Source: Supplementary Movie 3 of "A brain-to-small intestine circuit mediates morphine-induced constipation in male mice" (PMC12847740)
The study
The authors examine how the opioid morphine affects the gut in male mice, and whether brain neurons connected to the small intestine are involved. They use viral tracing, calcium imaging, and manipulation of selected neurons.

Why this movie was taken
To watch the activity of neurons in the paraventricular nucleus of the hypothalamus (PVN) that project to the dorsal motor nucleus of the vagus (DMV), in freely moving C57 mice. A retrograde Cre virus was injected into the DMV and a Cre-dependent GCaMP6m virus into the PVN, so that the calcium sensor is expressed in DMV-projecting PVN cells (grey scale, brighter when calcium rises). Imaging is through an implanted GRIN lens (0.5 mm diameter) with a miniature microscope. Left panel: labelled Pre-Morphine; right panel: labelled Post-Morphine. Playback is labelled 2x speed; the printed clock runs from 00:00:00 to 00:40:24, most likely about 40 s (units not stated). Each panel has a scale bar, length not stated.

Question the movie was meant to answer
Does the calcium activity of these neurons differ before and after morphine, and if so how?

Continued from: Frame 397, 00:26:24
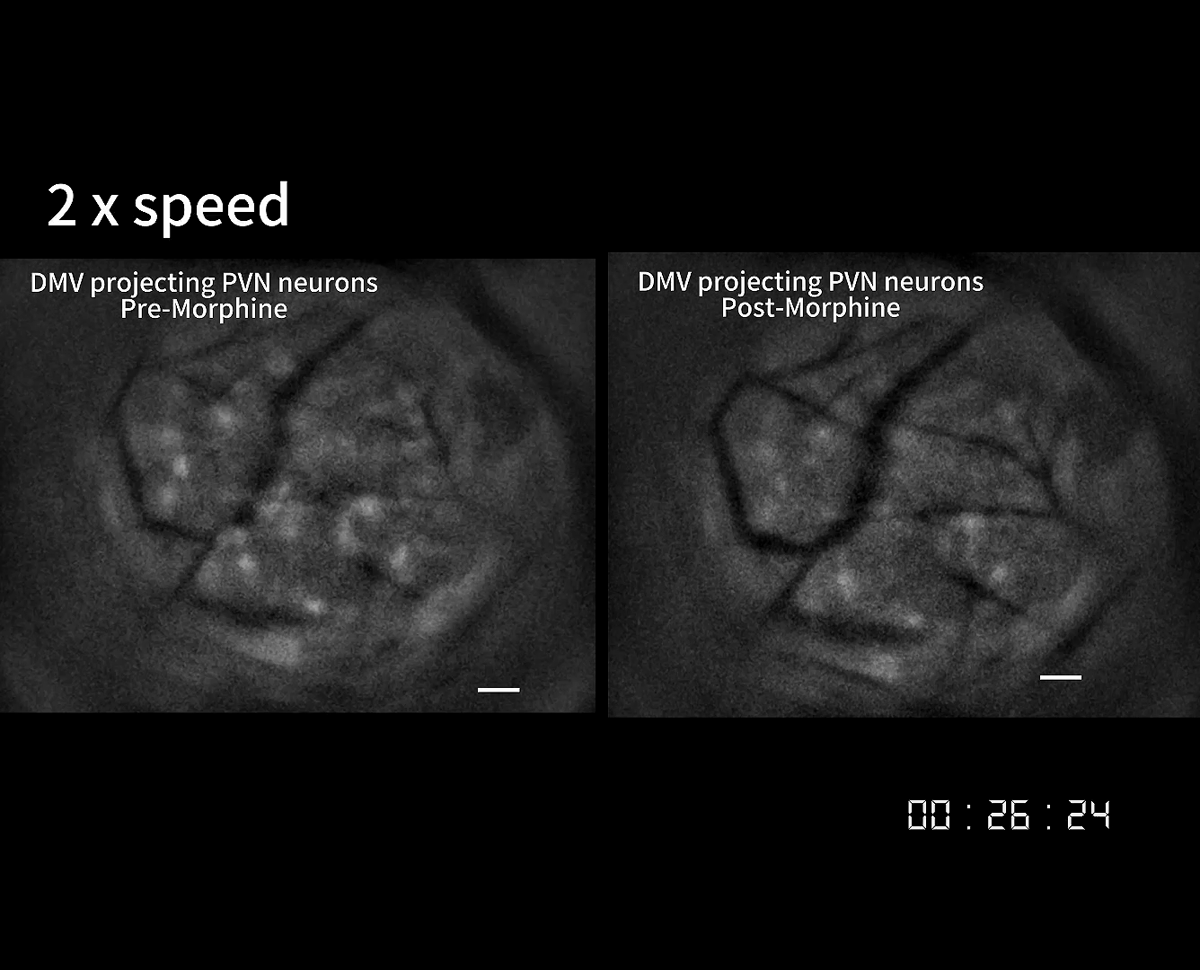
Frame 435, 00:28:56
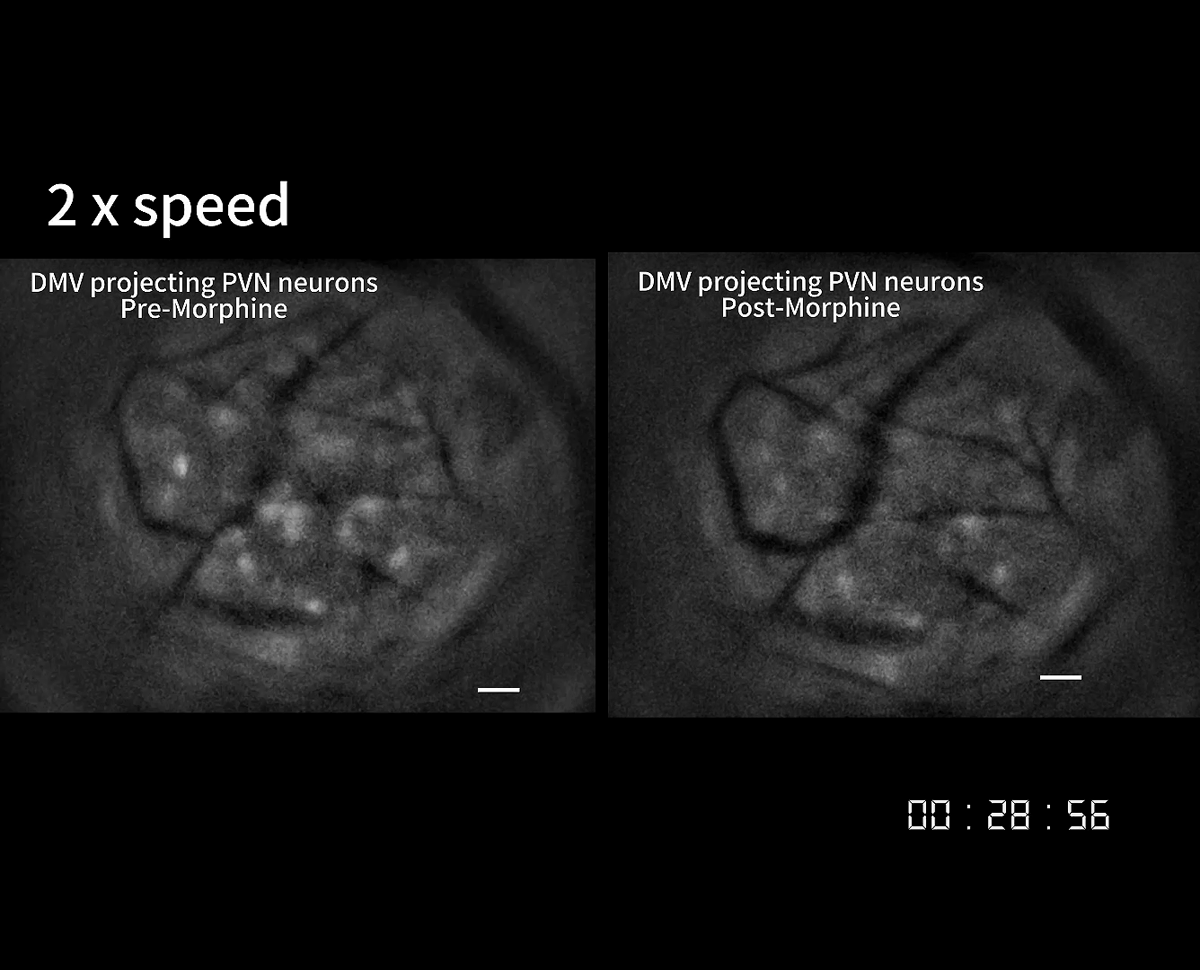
Before morphine, two sets of DMV-projecting neurons become more active. In the vessel-bounded patch, the elongated soma climbs in steps, near 26:25 and again near 28:00, and becomes the brightest cell there. Its staircase suggests sustained or repeated spiking that adds calcium faster than the cell clears it. The outer and lower-corner somata beside it fade, so the drive is particular to this cell.

In the small group beside the main vessel, adjoining somata strengthen from about 28:20 and are clearly brighter by 28:56, reversing the dimming noted last time. Such a joint rise may reflect shared excitatory input driving spikes and calcium entry, although blurred light from one cell could spread over its neighbours. A diffuse glow also grows in the tissue across the nearby vessel, perhaps from out-of-focus cells or neurites. Fine vessels sharpen there at the end, so focus may contribute, but the soma at the lower vessel tip and the upper soma of the far cluster change much less than the group.

After morphine, the visible somata change little and no group is recruited. This again fits rarer bursting, and perhaps less shared excitation.

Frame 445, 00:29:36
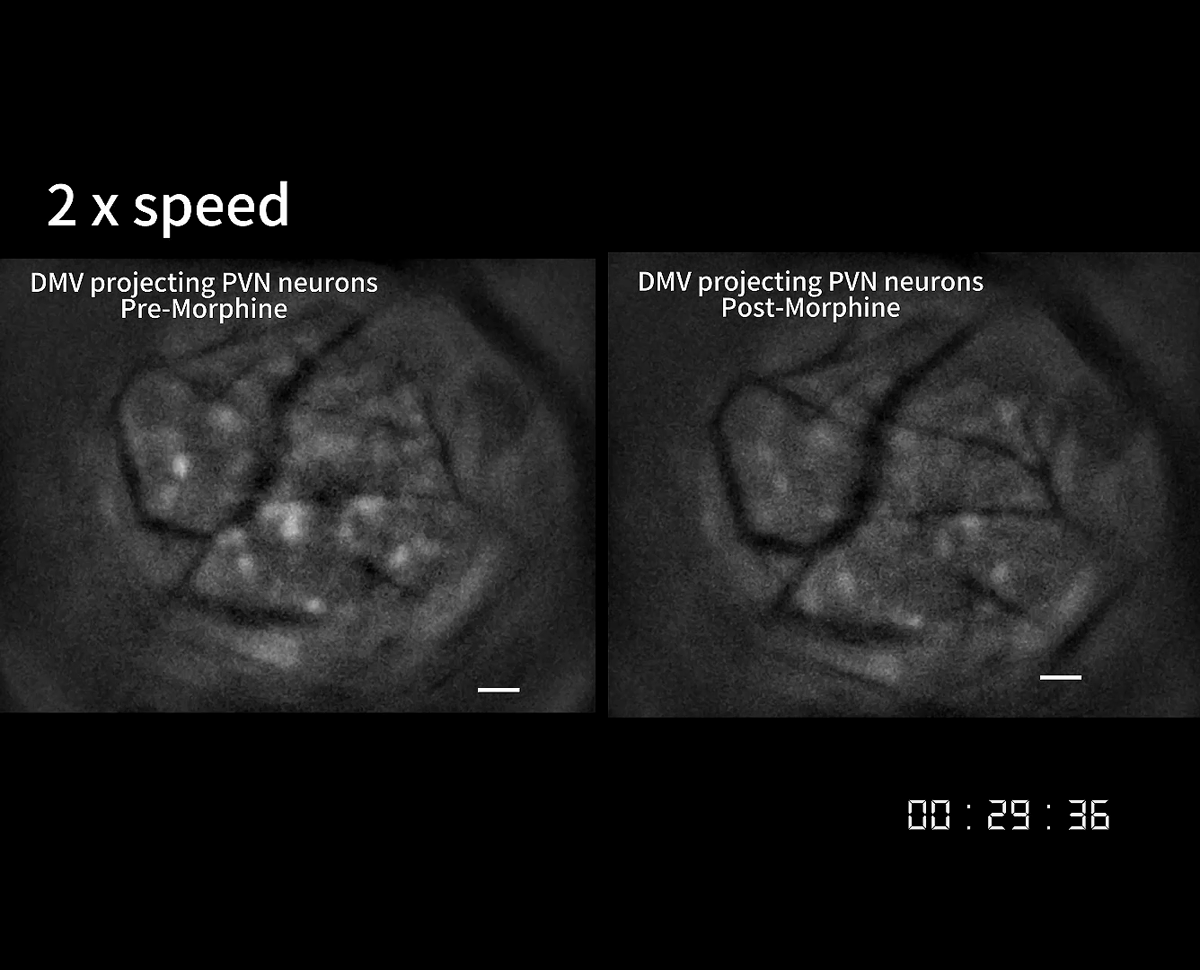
Before morphine, the DMV-projecting neurons in the small group beside the main vessel intensify their activity rather than simply holding it. One soma in the group nearly doubles its signal above the surrounding tissue by the end, with the steepest part after 29:20, while its neighbour stays bright. Continuing or denser spiking must be adding calcium faster than it is cleared. At the very end the outer soma of the vessel-bounded patch starts to rise again.

Several other cells gain more weakly at the same time: a fainter cell or neurite beside the lower soma of the far cluster emerges from about 29:20, and a soma across the main vessel brightens. This is the widest joint rise so far and could reflect a shared excitatory input. However, the vessels gain contrast together with it, so an optical change probably accounts for part of the weaker gains; it cannot easily produce the much larger rise of one soma in the group. The elongated soma in the patch remains bright.

After morphine, the same few somata show no clear transient or group activation. This adds only modest support for rarer bursting, because the interval is so brief.

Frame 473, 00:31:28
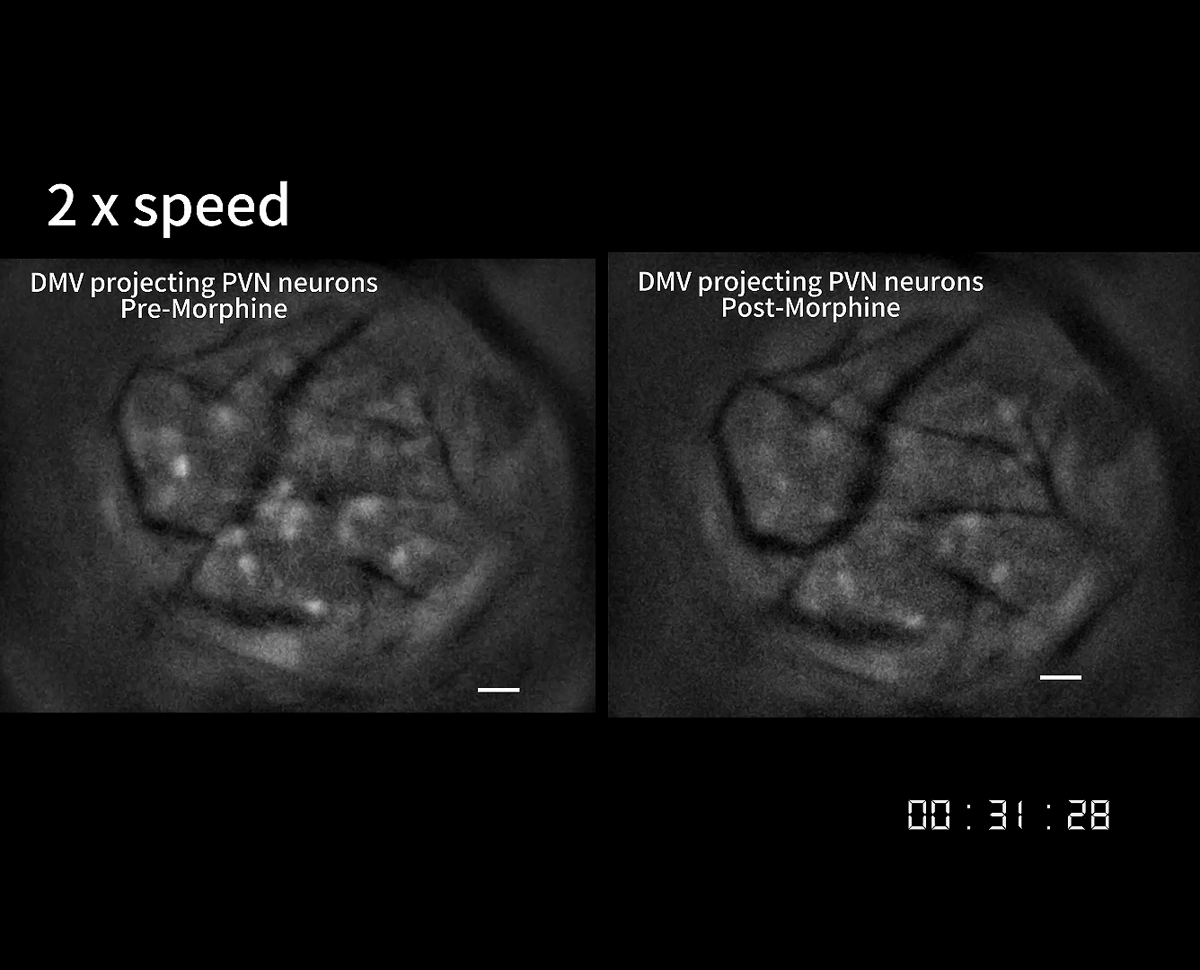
Before morphine, activity in the DMV-projecting neurons moves on from the group beside the main vessel. Its brightest soma peaks near 29:50 and then dims, losing about half of its gain by the end, so the drive has probably weakened and calcium is being cleared. As it dims, a small soma at the group's upper edge, against the vessel, brightens abruptly between about 30:40 and 31:10, a burst next door to a cell that is quietening.

In the vessel-bounded patch, the outer soma, above the elongated one, brightens sharply to a peak near 30:05, then fades over the rest of the interval. This is the fifth burst of the same cell, with its usual fast rise and slower fall, and it follows the previous one sooner than the earlier spacing of about 7 to 9 clock units. The elongated soma remains bright throughout, so focus alone is an unlikely cause.

After morphine, no soma shows a comparable transient, and a faint one in the matching patch dims slightly. Rarer bursting still fits, with low-rate spiking possible.

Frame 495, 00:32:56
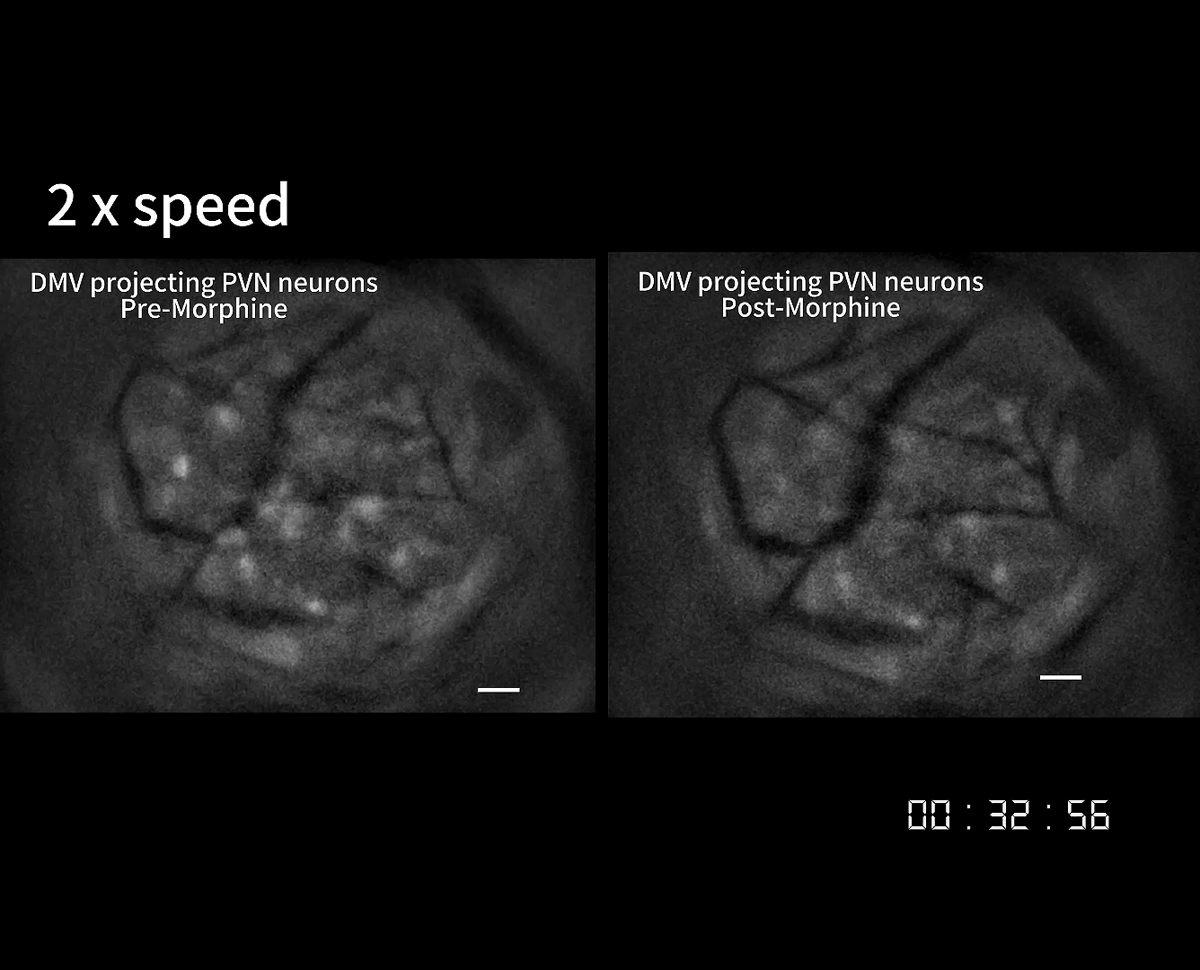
Before morphine, the DMV-projecting neurons make only modest, mixed changes, with no new burst. In the small group beside the main vessel, the somata dim slowly and blur together by 32:56, continuing the fall from their shared activity as calcium is cleared. The lower soma of the far cluster and the bright cell at the lower vessel tip also dim slightly. Against this trend, the upper soma of the far cluster stands out more from about 32:16, and the upper soma of the vessel-bounded patch strengthens a little by the end, perhaps through renewed spiking. The elongated soma in that patch stays bright until late, then weakens slightly. Some vessel edges soften at the end, so a focus shift may add to the small falls, but it explains the opposite gains less easily.

After morphine, the cell at the lower vessel tip gains slightly, the other somata stay nearly constant, and the earlier transients are not repeated. This remains consistent with rarer bursting, but such a quiet interval before morphine too makes it weak evidence on its own.

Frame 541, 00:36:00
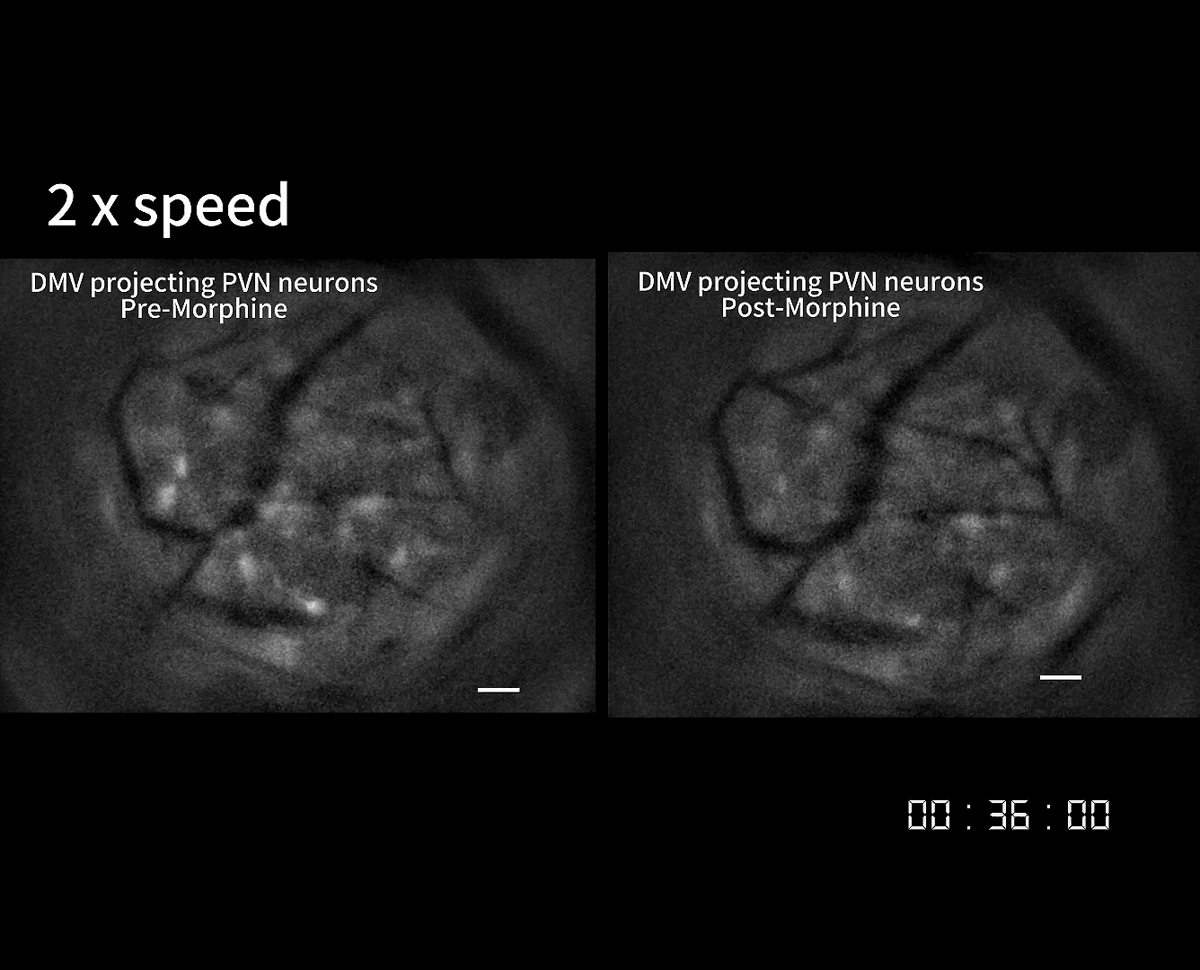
Before morphine, a DMV-projecting neuron in the vessel-bounded patch fires a strong burst. The lower-corner soma, just below the elongated one, is faint until about 35:20, then brightens sharply and is near its peak by 36:00. It is a different cell from the outer one above the elongated soma, which had burst repeatedly and now stays dim. Spikes opening many calcium channels within a short time would explain so steep a rise.

The bright cell at the lower vessel tip also strengthens abruptly by 36:00, so a shared input may have reached both. Earlier, the diffuse glow across the vessel from the active group had a brief second rise near 33:45. The patch's upper soma and the group beside the main vessel dim. The vessels gain contrast at the end, so an optical change may exaggerate the smaller gains, but not easily create the large rise in one soma beside a steadier neighbour.

After morphine, a soma in the far cluster, close under the vessel that borders it, brightens slowly from about 33:40. It is a gradual gain rather than a burst, and suggests that low-rate firing may be building in one cell; the other somata show no comparable transient.

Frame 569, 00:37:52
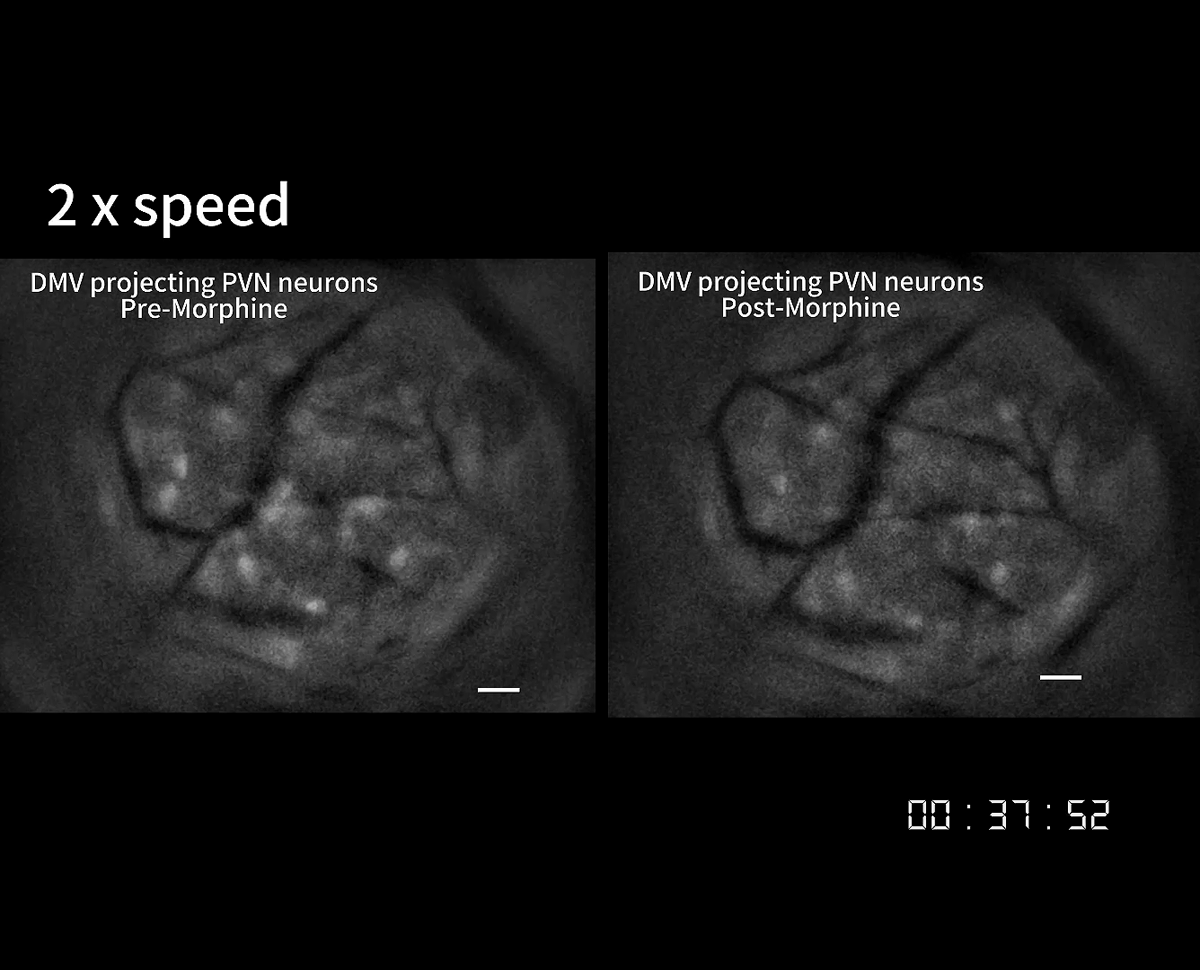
Before morphine, the DMV-projecting neuron that had just burst is quietening. Its soma, below the elongated one, fades gradually from just after 36:00 and is clearly dimmer by 37:20, though it still stands out at 37:52; firing has probably slowed, with calcium being cleared. The bright cell at the lower vessel tip dims over the same period, so its late gain was also brief. Meanwhile, a soma at the upper edge of the group beside the main vessel emerges and is strongest near 37:50, which suggests renewed spiking there. The upper soma of the far cluster holds, so a shared focus shift is an unlikely cause of these opposite changes.

After morphine, the elongated soma of the vessel-bounded patch brightens slowly but steadily from about 36:15 to 37:52. It lies below the outer cell that fired near 22:24, so another neuron is becoming active. The slow climb fits spiking that gradually raises calcium. The patch's upper soma also gains slightly, so focus may contribute a little. The far-cluster soma that had begun to brighten keeps its gain. Activity is therefore sparse rather than absent.

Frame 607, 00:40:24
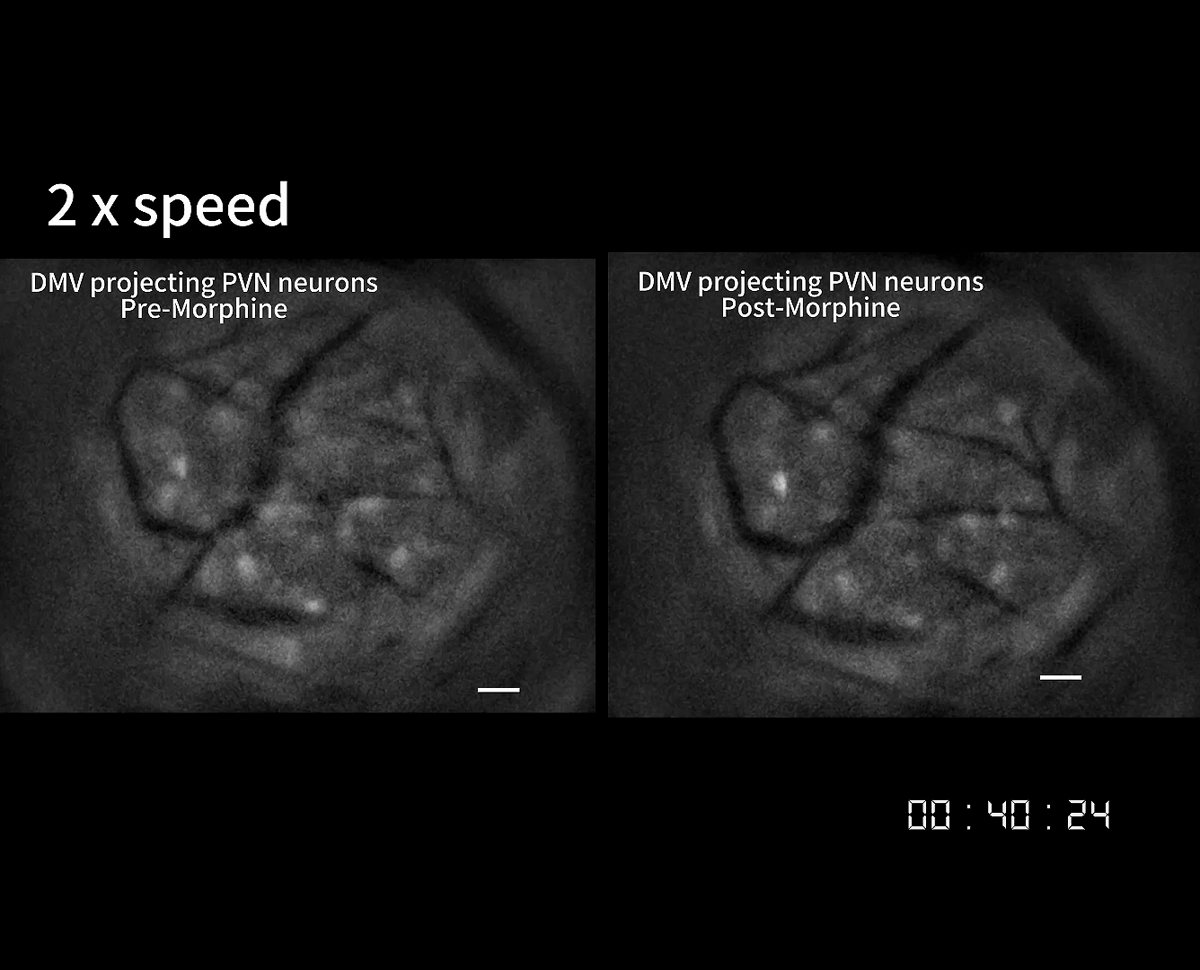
After morphine, the elongated DMV-projecting neuron of the vessel-bounded patch fires strongly, the third large calcium event in that recording. Its soma continues its slow climb to about 38:10, brightens sharply by 38:50 and stays bright to 40:24. The plateau suggests that continued or repeated spiking keeps calcium entering as fast as it is cleared. Relative to the patch's upper soma and the vessels, it matches the elongated soma that was persistently bright before morphine, and it is a different cell from the outer one that fired near 22:24. In the far cluster, the soma close under the bordering vessel brightens further from about 38:15, while the cluster's other somata barely change, so focus is an unlikely cause.

Before morphine, the soma below the elongated one keeps fading until near the end, and the one at the upper edge of the group beside the main vessel loses its late gain. Most others hold.

Overall, transients are rarer, weaker on average and involve fewer cells after morphine, but are not abolished. This fits opioid inhibition of these neurons or their inputs, though one short recording pair cannot identify the mechanism or exclude differences in arousal, movement or focus.

